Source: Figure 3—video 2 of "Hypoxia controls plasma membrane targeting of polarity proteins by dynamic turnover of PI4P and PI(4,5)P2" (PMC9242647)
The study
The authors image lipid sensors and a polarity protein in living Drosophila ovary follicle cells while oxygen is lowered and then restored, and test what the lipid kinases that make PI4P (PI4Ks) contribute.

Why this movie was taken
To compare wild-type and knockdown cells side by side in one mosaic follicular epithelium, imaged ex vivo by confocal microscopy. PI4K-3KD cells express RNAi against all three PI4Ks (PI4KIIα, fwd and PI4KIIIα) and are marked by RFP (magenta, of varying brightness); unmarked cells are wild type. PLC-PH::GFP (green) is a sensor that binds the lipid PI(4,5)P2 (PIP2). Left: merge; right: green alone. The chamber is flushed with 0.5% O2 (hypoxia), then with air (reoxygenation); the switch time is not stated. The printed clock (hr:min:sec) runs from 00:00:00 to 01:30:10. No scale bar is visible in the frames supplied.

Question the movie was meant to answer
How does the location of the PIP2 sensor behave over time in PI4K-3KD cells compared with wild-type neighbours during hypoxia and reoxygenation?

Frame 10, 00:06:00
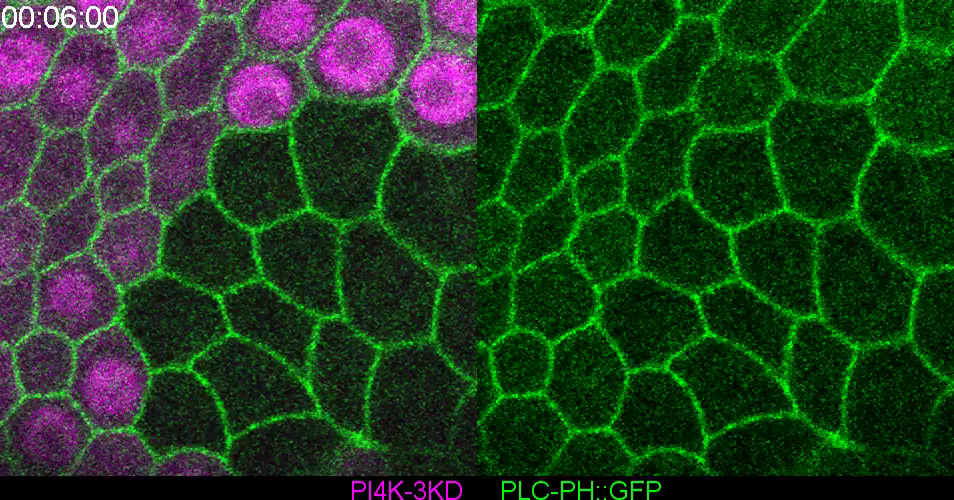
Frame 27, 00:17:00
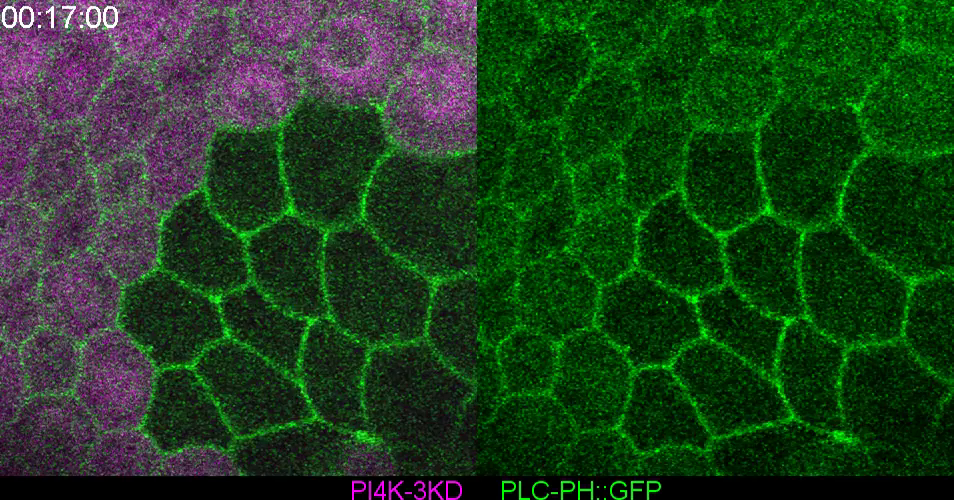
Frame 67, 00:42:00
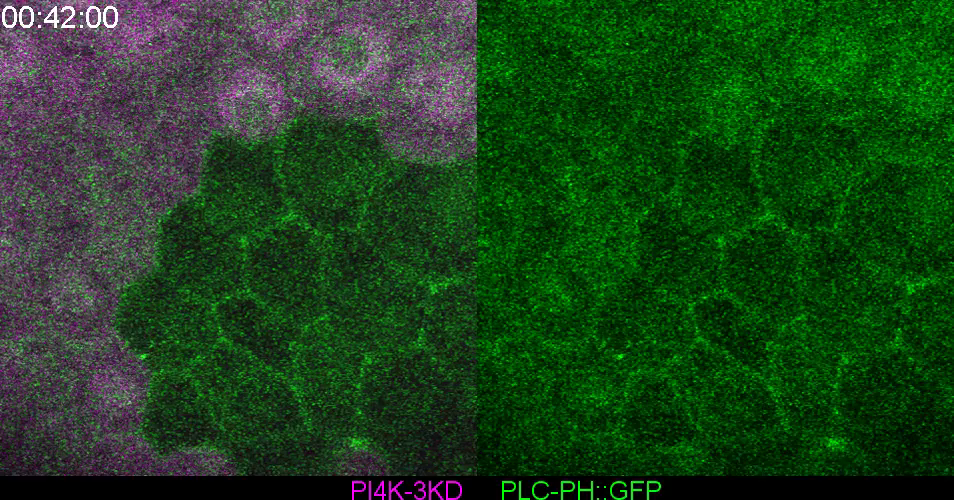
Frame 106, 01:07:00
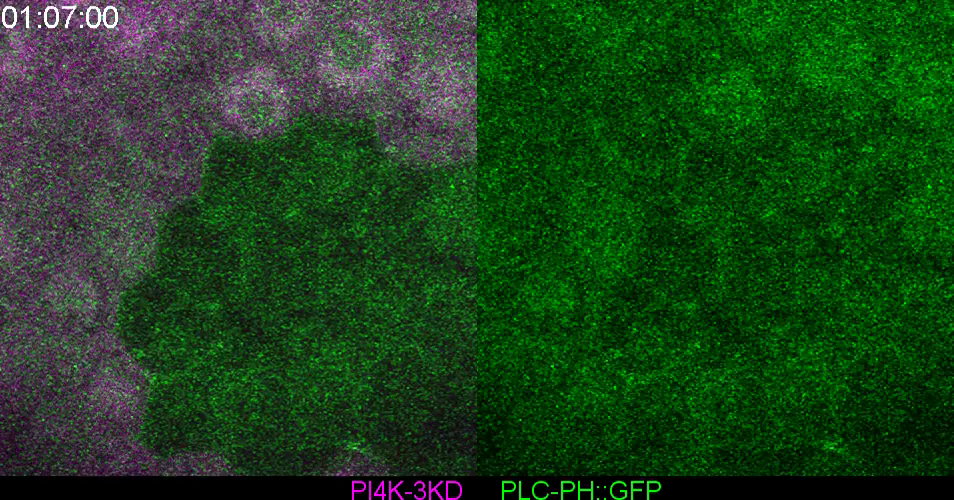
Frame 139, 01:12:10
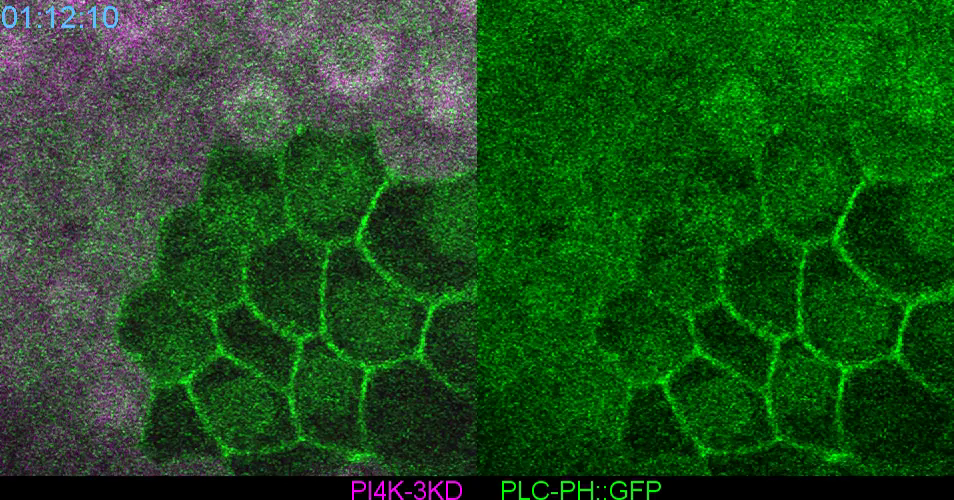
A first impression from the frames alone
RFP nuclear retention fails before PIP2 but returns after wild-type PIP2, suggesting a ladder of energy thresholds. Seen: RFP leaves knockdown nuclei within the first minutes, before membrane PLC-PH falls clearly in either genotype. After air, wild-type contacts relabel first (about 01:10:40 to 01:13:20), then RFP refills knockdown nuclei (from about 01:13:00), then knockdown contacts relabel (from about 01:16:10). The process that fails first is therefore not the first to return. Established: active nuclear import depends on RanGTP, so it is sensitive to cell energy. Inference: import may need a higher energy charge than wild-type PIP2 synthesis, while knockdown PIP2 is limited further by PI4P supply. The marker may thus be an unplanned energy reporter inside the knockdown cells. Caveats: RFP is visible only in knockdown cells, and import and lipid kinetics differ.

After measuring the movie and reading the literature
Low oxygen empties marker protein from cell nuclei
When fly ovary cells lose oxygen, a red marker protein normally held in the nucleus spreads into the cell within minutes, usually before the membrane lipid PIP2 sensor has half faded, and after air is restored it half-refills the nucleus later than the sensor returns in neighbouring normal cells.

Untested first: these movies contain no nuclear marker in wild-type cells and no ATP sensor in the mosaic tissue, so neither energy as the cause nor a threshold can be shown.

What is seen: the red clone marker sits in the nucleus in air, spreads through the cell as oxygen falls, and is gathered back after air returns. In the main movie, half of its nuclear excess is gone by 5.3 min, against 9.1 min for the PIP2 sensor at knockdown contacts (RFP earlier at 13/14 nuclei) and 19.9 min at wild-type contacts (5/5). The start of loss is not earlier than at knockdown contacts (5/14), which corrects the reader. After air, half-return comes at 3.1 min for wild-type contacts, 6.0 for RFP and 10.8 for knockdown contacts; RFP followed nearby wild-type contacts at 4/4 nuclei and preceded knockdown contacts at 9/10, but only 6/10 at the 20% level.

The half-time orders repeat in 4 of 4 further movies: RFP after nearby wild-type contacts at 35/35 nuclei. RFP before knockdown contacts does not repeat throughout (13/15, 28/31, but 6/23 and 0/5, where puncta interfere). Bleaching is unlikely, because RFP refills while imaging is denser.

The likely cause, inferred, is loss of active nuclear import as ATP falls, followed by passive leak. Import is established to depend on RanGTP, and the authors' ATP sensor reaches its floor by 11 min of hypoxia.

The ladder of thresholds is not established. The reversal compares two genotypes. Within knockdown cells RFP is first out and, in 3 of 4 PIP2 movies, first back by half-time. RFP also refills about twice as slowly as wild-type PIP2, and in the ttc7 movie both start together (lag 0.07 min; RFP later in 10/18). Against my reading, a start lag of about 1.7 min remains in the main (4/4) and PI4KIIIα (5/5) movies, and PI4K-2KD stills, where lipid kinetics are near wild type, show partly refilled nuclei beside sharp contacts. Later ATP recovery or a real threshold could explain these.

Figures 2, 3, 5, 6 and Figure 3 supplement 1 show the redistribution, but the text examined does not discuss or plot it. Loss of import on energy depletion is, from memory, long known; those papers could not be opened. What remains is a free transport readout in RFP clone movies, and its timing. The decisive test is a nuclear marker in both genotypes with an ATP sensor.

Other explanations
1. Energy-threshold ladder (import needs more ATP than wild-type PIP2 synthesis). For: half-time order in 5/5 movies; onset lag in two to three movies; PI4K-2KD stills. Against: no onset lag in ttc7 (10/18); crosses genotypes; inside knockdown cells RFP is first out and, by half-time, first back in 3 of 4 PIP2 movies, so no reversal is measured within one cell type. About 20%.
2. Knockdown cells recover ATP later than wild-type neighbours. For: lag varies with knockdown (1.7, 1.65, 0.87, 0.07 min). Against: no ATP data by genotype; the PI4K-2KD stills hint at a lag without slow lipid recovery. About 30%, compatible with the main explanation.
3. Oxygen wave across the field. For: wild-type onset spreads over about 1-2 min in PIP2 movies. Against: local pairing keeps the half-time order. Under 10% as whole cause.
4. Bleaching, light damage, saturation or focus. Against: reversal under denser imaging; five movies. Under 3%.
5. Pore leakiness, or an acid/stress effect on Ran or importins rather than low ATP. For: reversible red dimming hints at a pH or optical effect. Against: P4M×2::GFP stays out of nuclei through hypoxia, against gross envelope leak. About 10-15%.

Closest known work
Nearest opened: PMC9242647 (source). Same: the movies, the PIP2 order by genotype, ATP fall and recovery, PI4P recovery at very low ATP. Left as new: timing of nuclear RFP release and refilling against those contacts.
Search-result openings only, not opened: PMC9857240 (Importin 13; says Ran-dependent transport is known to be impaired under stress; no oxygen or lipid timing); PMC1215477 (Drosophila Ran/profilin; no hypoxia).
From memory, not read: inhibition of Ran-dependent transport by ATP depletion, and NLS-GFP leaking out of yeast nuclei on energy poisoning. Guessed ids PMC2174045 and PMC4621830 were not in the open collection. These are leads, and would make the release itself expected. No search returned a side-by-side timing of nuclear import and PIP2.

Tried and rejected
Start-to-end linked tracking lost many nuclei, so loss and return were tracked separately. Two analysis runs failed technically. Looked for an onset lag that would demand a threshold: present in main (4/4) and PI4KIIIα (5/5), weak in rbo (8/9, p=0.13), absent in ttc7 (10/18); back-extrapolation assumes exponential kinetics. Start-of-loss order against knockdown contacts: 5/14 main, 3/4, 13/14, 13/19, 30/31, so not general. RFP before knockdown contacts at 20% return: 6/10 main, 0/5, 9/15, 8/23, 30/31, so not general either. Cell-by-cell coupling of RFP and knockdown contact return: rho 0.79 ttc7, 0.66 PI4KIIIα, not significant in main, rbo or the PI4P movie. Bleaching and illumination rejected by return under denser imaging. PI4P-movie contact timing judged unreliable because of puncta.

